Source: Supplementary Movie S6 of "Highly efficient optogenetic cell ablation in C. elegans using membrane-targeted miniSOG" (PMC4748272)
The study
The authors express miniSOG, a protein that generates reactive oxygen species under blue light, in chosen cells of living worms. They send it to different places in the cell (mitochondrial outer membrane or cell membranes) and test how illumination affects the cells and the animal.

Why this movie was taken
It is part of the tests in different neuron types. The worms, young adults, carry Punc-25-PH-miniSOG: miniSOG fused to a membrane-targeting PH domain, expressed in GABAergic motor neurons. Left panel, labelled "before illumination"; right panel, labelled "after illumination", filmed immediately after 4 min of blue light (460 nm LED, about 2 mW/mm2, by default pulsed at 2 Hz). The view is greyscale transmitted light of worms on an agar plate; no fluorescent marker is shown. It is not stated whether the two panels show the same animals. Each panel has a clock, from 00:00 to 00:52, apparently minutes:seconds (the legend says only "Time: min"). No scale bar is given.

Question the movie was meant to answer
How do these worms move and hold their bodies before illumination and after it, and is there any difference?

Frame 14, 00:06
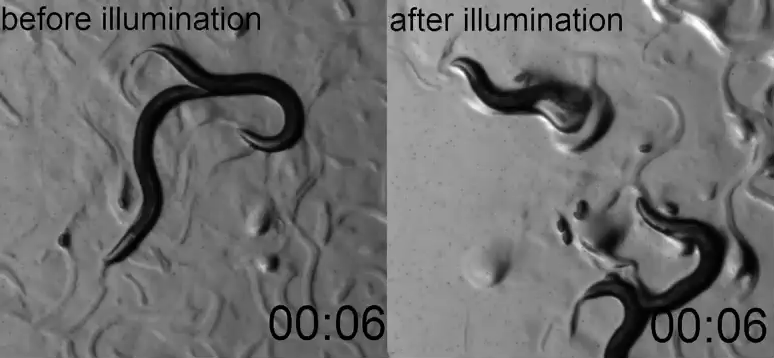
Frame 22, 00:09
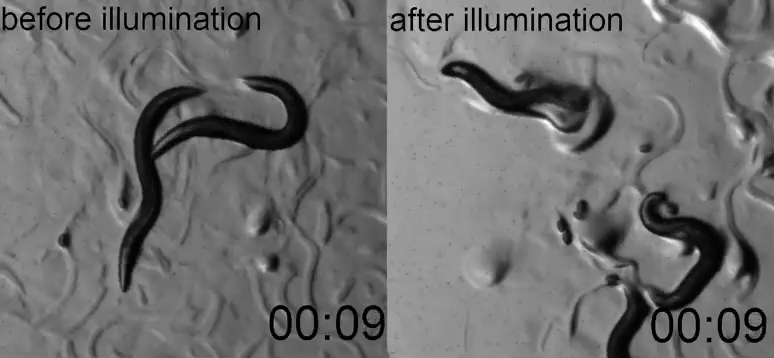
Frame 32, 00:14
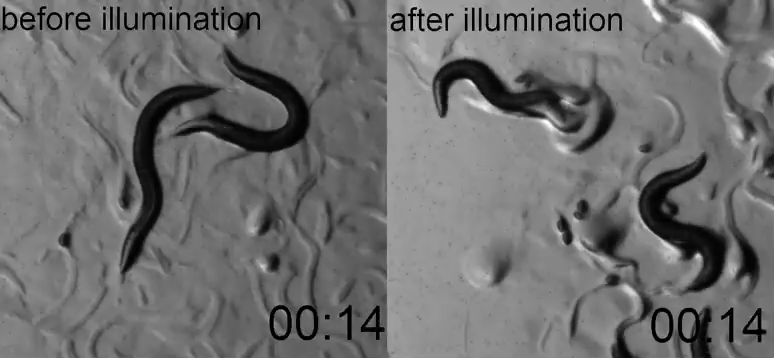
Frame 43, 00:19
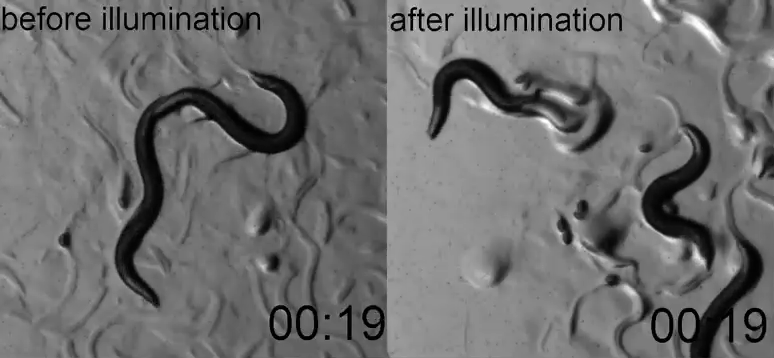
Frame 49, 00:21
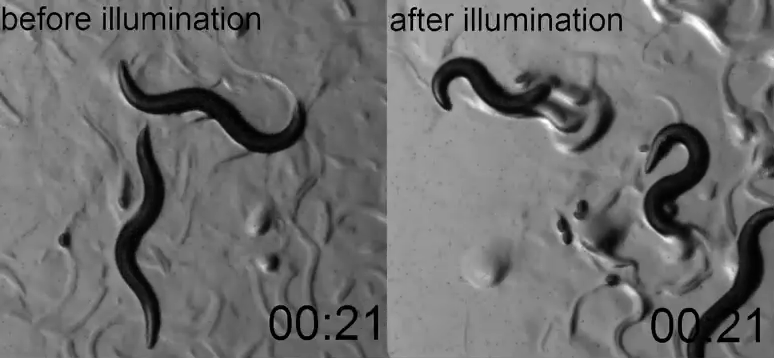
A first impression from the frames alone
The deepest body bends of one illuminated worm all fall on the same, probably dorsal, side. Seen: at frames 89-96 two egg-like ovals appear on the outer, convex edge of the ring this worm forms. Established: the vulva is ventral and a worm crawling on its side seldom rolls over. Inference: the right-hand side along its direction of travel is ventral, so the animal's other bends can be assigned a side. The opening U (frames 7-14), the deep hook that persists as an inverted U (frames 47-66) and the closed ring (frames 83-93) all turn left along the direction of travel, so all are probably dorsal. Opposite bends occur, including a tight head hook at frames 20-24, but the deepest body bends share one side. The notes argued dorsal bias from one turn; this extends it through the movie. Stronger loss of inhibition from DD than VD neurons would fit. A chance run in one worm, or a habitual turning side, would also fit.

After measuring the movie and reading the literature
Illuminated worm bends furthest toward its back
After light damage to its inhibitory motor neurons, one worm (1 of 3 in view) made its three most far-reaching body bends toward its back, as eggs emerging on the opposite side show, but its bends to both sides were equally sharp and nothing here shows that the light caused the bias.

The test that would tie this bias to light, the same worm before treatment or more worms with known belly side, cannot be run here. What follows concerns one worm.

In the after-light panel it crawls a loop and lays eggs while curled. The eggs come out between frames 90 and 98 on the outer edge of the ring, at a spot that was bare before it arrived, half-way to six-tenths down the body and on its right. That is where the vulva should be, so right is ventral and left is dorsal. No rolling was seen in the sampled frames.

I traced signed midlines in 30 frames. The opening U totals about 330 degrees while two dorsal turns merge, the inverted U 217-293 and the ring up to 367. Ventral bends reach about 100-165 degrees in the mid-body, 185-194 as head hooks. So 3 of 4 dorsal bends exceed all 3 ventral ones; counted singly, the opening bend (140-178) does not stand out, leaving two. Dorsal bending is 157 degrees per frame against 79 ventral, and the net turn is about 259 degrees dorsal. Against the claim, peak curvature is equal on both sides (9.3 versus 9.9; dorsal larger in 16 of 30 frames).

A worm in the before panel also makes a U of 197-246 degrees, so a deep bend is not diagnostic of light. The top illuminated worm bends deeply both ways, side unknown. The lower one hooks away from an egg-like body, which would make that hook dorsal too, but the body was there at frame 1. No other listed movie shows this strain, and neither of two opened could be scored.

Killing DD neurons alone gives deeper dorsal flexures and circles with the vulva outside, as here; worms lacking GABA show no such bias. Spontaneous deep turns are ventrally biased, so this run is unusual. Uneven DD loss is plausible; a chance run on top of general loss of inhibition is at least as likely.

The paper calls these worms shrinker Unc and plots speed and shrinking. Figure 3a appears to show this same worm, mirrored, at about frame 62, with an unexplained arrow on the concave, dorsal side. Figure S5 shows neurons at 24 h without separating DD from VD.

Verdict: side sound; an angular bias in one worm; a known kind of behaviour; cause untested.

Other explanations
1. Uneven acute loss of DD (dorsal) over VD (ventral) inhibition in this animal, about 30%. For: DD ablation gives deeper dorsal flexures and dorsal circles with the vulva outside, radius 0.61 body lengths, and acute DD inhibition gives a tight dorsal bend. Here net dorsal turn is +259 deg over about 2.5 body lengths, crudely 0.56 body lengths as an arc; this uses the undulating path, so the true radius is smaller. The strain is an extrachromosomal array, so mosaic expression could spare VD cells (inference). Against: no DD/VD readout; symmetric peak curvature; one worm.
2. Uneven damage to head (RME) or other GABA neurons, about 10%. For: each body bend starts as a head hook and travels back. Against: head hooks are tight on both sides.
3. Steering by ruts or neighbours, about 10%. For: the worm lies against a neighbour at frames 1-22, among deep tracks, and touches the top worm's mound around the ring. Against: it recurs at three places.
4. Habitual dorsal turning before light, about 5%: untestable, identity across panels unknown.
5. Artefact (wrong side, roll, mirrored file), under 5%. Egg exit fixes the side even if the image is flipped; no roll seen.

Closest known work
Nearest, passages read: PMC3614513 (Donnelly 2013): DD ablation gives deeper dorsal flexures and dorsal circles, vulva outward; VD ablation the reverse; unc-25 mutants no directional bias; optical DD inhibition a dorsal bend. Same posture and vulva-out circling. Differs: selective DD loss, in groups of animals. Left as new: only that one worm after light damage to all unc-25 neurons did likewise for under a minute.
PMC5030097: spontaneous deep omega and delta turns are ventrally biased; opposite side, GABA intact.
PMC6173582: AS depolarisation gives dorsal bias and circling; a cholinergic class, excitation.
PMC7986531: GABA mutants and ablated worms shrink, decreased amplitude reported; its modelling neglects dorsal-ventral asymmetry.
PMC6062986: SER-2 in RME and D neurons in ventral omega turns; no ablation.
PMC4748272 is the source paper.

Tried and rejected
Dark bumps beside the before-light worms (80-116) as fresh eggs: rejected, a deposit lay near there before and the bump's origin is unclear. Objects inside the top worm's ring as its eggs: rejected, debris present from frame 1. Egg-like body at the lower worm's hook as proof of its belly side: not accepted, already there at frame 1. Depth as peak curvature: no asymmetry. Body length (about 200 px after, 228-263 before) fits shrinking, but scale and identity across panels are unstated. Pixel correlation of Fig. 3a with the movie: not possible, figure not in the sandbox.

